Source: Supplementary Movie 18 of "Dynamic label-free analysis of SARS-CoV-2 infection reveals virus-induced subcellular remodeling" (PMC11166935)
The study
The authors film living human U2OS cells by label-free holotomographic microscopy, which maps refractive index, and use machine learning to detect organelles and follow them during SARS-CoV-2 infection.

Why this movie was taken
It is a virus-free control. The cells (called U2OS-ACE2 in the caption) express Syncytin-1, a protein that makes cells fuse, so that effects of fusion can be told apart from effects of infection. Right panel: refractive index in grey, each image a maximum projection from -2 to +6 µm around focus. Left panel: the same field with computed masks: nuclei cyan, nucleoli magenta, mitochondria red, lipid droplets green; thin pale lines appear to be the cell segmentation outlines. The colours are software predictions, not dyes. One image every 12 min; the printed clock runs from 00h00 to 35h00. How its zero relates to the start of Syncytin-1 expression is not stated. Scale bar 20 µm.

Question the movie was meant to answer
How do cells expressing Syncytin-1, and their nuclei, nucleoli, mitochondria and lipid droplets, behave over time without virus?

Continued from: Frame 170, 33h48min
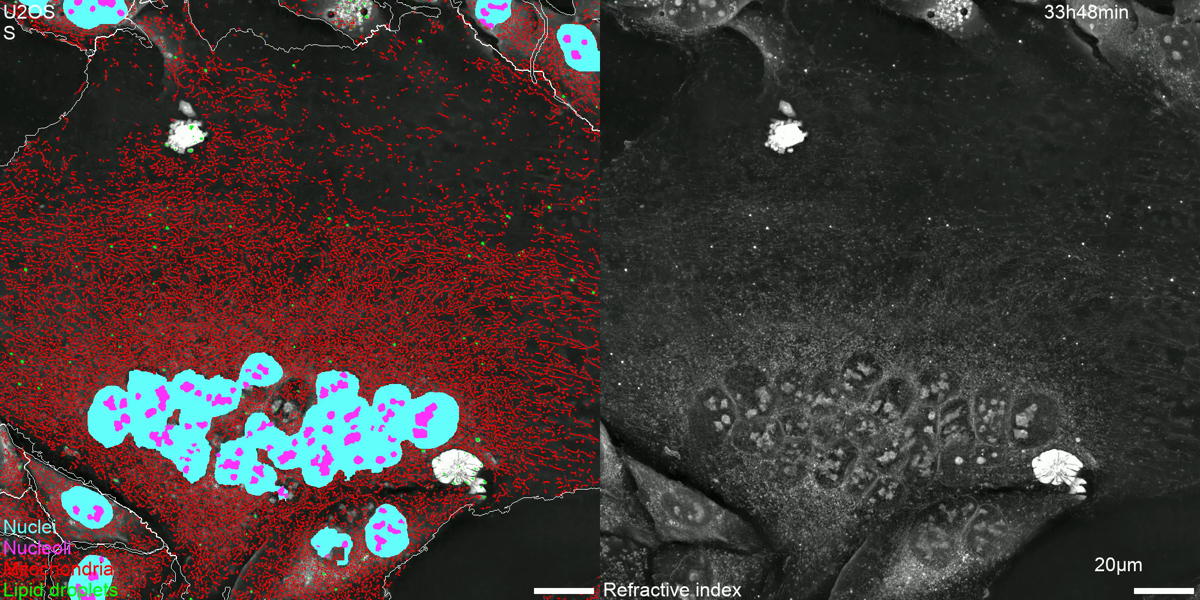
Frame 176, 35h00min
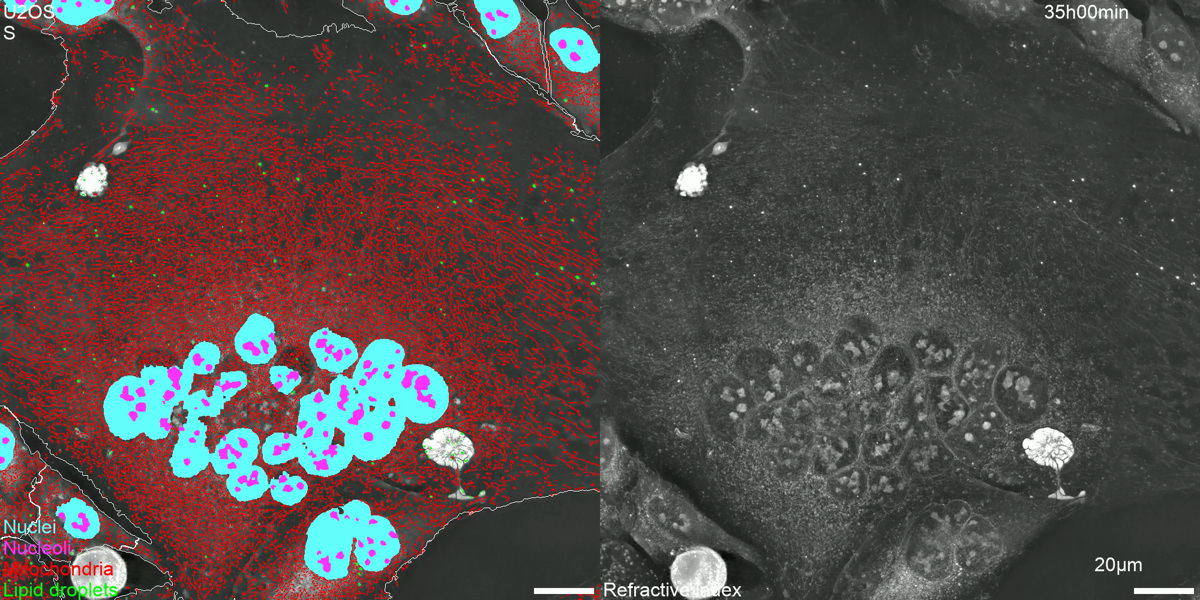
The syncytium is rounding its nuclear band into a broader cluster: nuclei at the ends edge inward while several upper ones shift outward, so the group shortens from about 123 to 114 µm and widens from about 48 to 63 µm. Pulling toward a shared centre plus crowding would probably do this. The ring shown by the nuclear masks is misleading, because nucleoli in the centre show that unmasked nuclei remain there. Mitochondria spread farther into the once-sparse upper cytoplasm.

The lower of the two daughters, flat until 34h24, grows denser by 34h36, retracts by 34h48 and is an 18 µm sphere at 35h00. This is probably mitotic entry. If it is the cell born near 12h12, that is almost 23 clock hours plus the unrecorded gap. The syncytium's nuclei keep their nucleoli meanwhile, so the two cytoplasms are presumably separate. The cleft beside the dense multinucleate cell narrows, but a seam and a step in density remain and its pressed-together nuclei stay where they were, so fusion is not shown.

Over this movie, virus-free fusion gathers nuclei and redistributes mitochondria, yet nucleoli persist, mitochondria stay short or threadlike, and lipid droplets remain sparse.

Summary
Syncytin-1 fuses touching cells, after which the shared cytoplasm reorganises. Until about 11h00, single-nucleus cells crawled and divided individually, without convincing fusion. The first probable pairs formed at 11h24–12h48. By 13h00, after a recording gap of unknown length, five nuclei shared one cell, and another fused cell had apparently just left mitosis. That dense mass resolved into three cells by about 15h00: one joined the syncytium at once, one stayed multinucleate and apparently separate, and a small third never visibly merged and probably died at 31h36–32h00. The syncytium recruited further neighbours, reaching about nine nuclei by 14h24 and roughly 20 by 17h24.

Nuclei gathered first into clusters, which met at 21h12–21h36 as a band of about 22. Dynein acting on linked microtubule asters probably drew them together, while shared motion of nuclei and a vacuole at 22h48–23h48 suggests that actomyosin flow contributed. The band later loosened, then contracted and rounded into a broader cluster by 35h00. Mitochondria thinned behind moving nuclei, then repopulated the periphery.

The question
The movie answers partly. It clearly shows virus-free fusion, nuclear gathering and mitochondrial redistribution: compare 00h00 and 12h12 with 17h24, 22h48 and 35h00. Packed nuclei keep visible seams and nucleoli, so clustering requires neither infection nor evident nuclear merging; a sister Syncytin-1 recording (Movie 17) forms a similar packed band. Mitochondria remain short or threadlike, without obvious collapse. Lipid droplets do not accumulate: their masked area relative to nuclei ends near its starting value, about 0.8–0.9%, whereas in one infected recording (Movie 8) it rises nearly fourfold, from 2.2 to 8.0%. Those ratios come from masks that miss some nuclei, and single fields are few for a firm comparison. Expression timing is unknown, and the gap hides the first large fusions.

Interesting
A fused cell apparently divided into three. Cells made by fusion carry doubled centrosomes and can divide multipolarly when these fail to cluster (PMC3208627). The three products are clear; the mitosis itself fell in the gap, so confidence is moderate. Live centrin and tubulin imaging would test it.

The large syncytium showed no mitosis for about 22 hours, while an unfused neighbour divided at about 23h12 and a daughter rounded at 35h00. Large syncytia may leave the cell cycle, as spike-induced syncytia can become senescent without virus (PMC11326701). The absence is clear in view; arrest is a guess. A FUCCI reporter, EdU labelling and senescence stains would test it.

Fusion was selective. Two small lower-left cells touched the syncytium for about 22 hours yet stayed separate, and so apparently did the dense multinucleate cell, although its sister fused. Low receptor or Syncytin-1 levels could explain this, but related cells behaving differently suggests that local contact or timing also matters. Mixing differently labelled cells and staining ASCT2 and Syncytin-1 would test it.

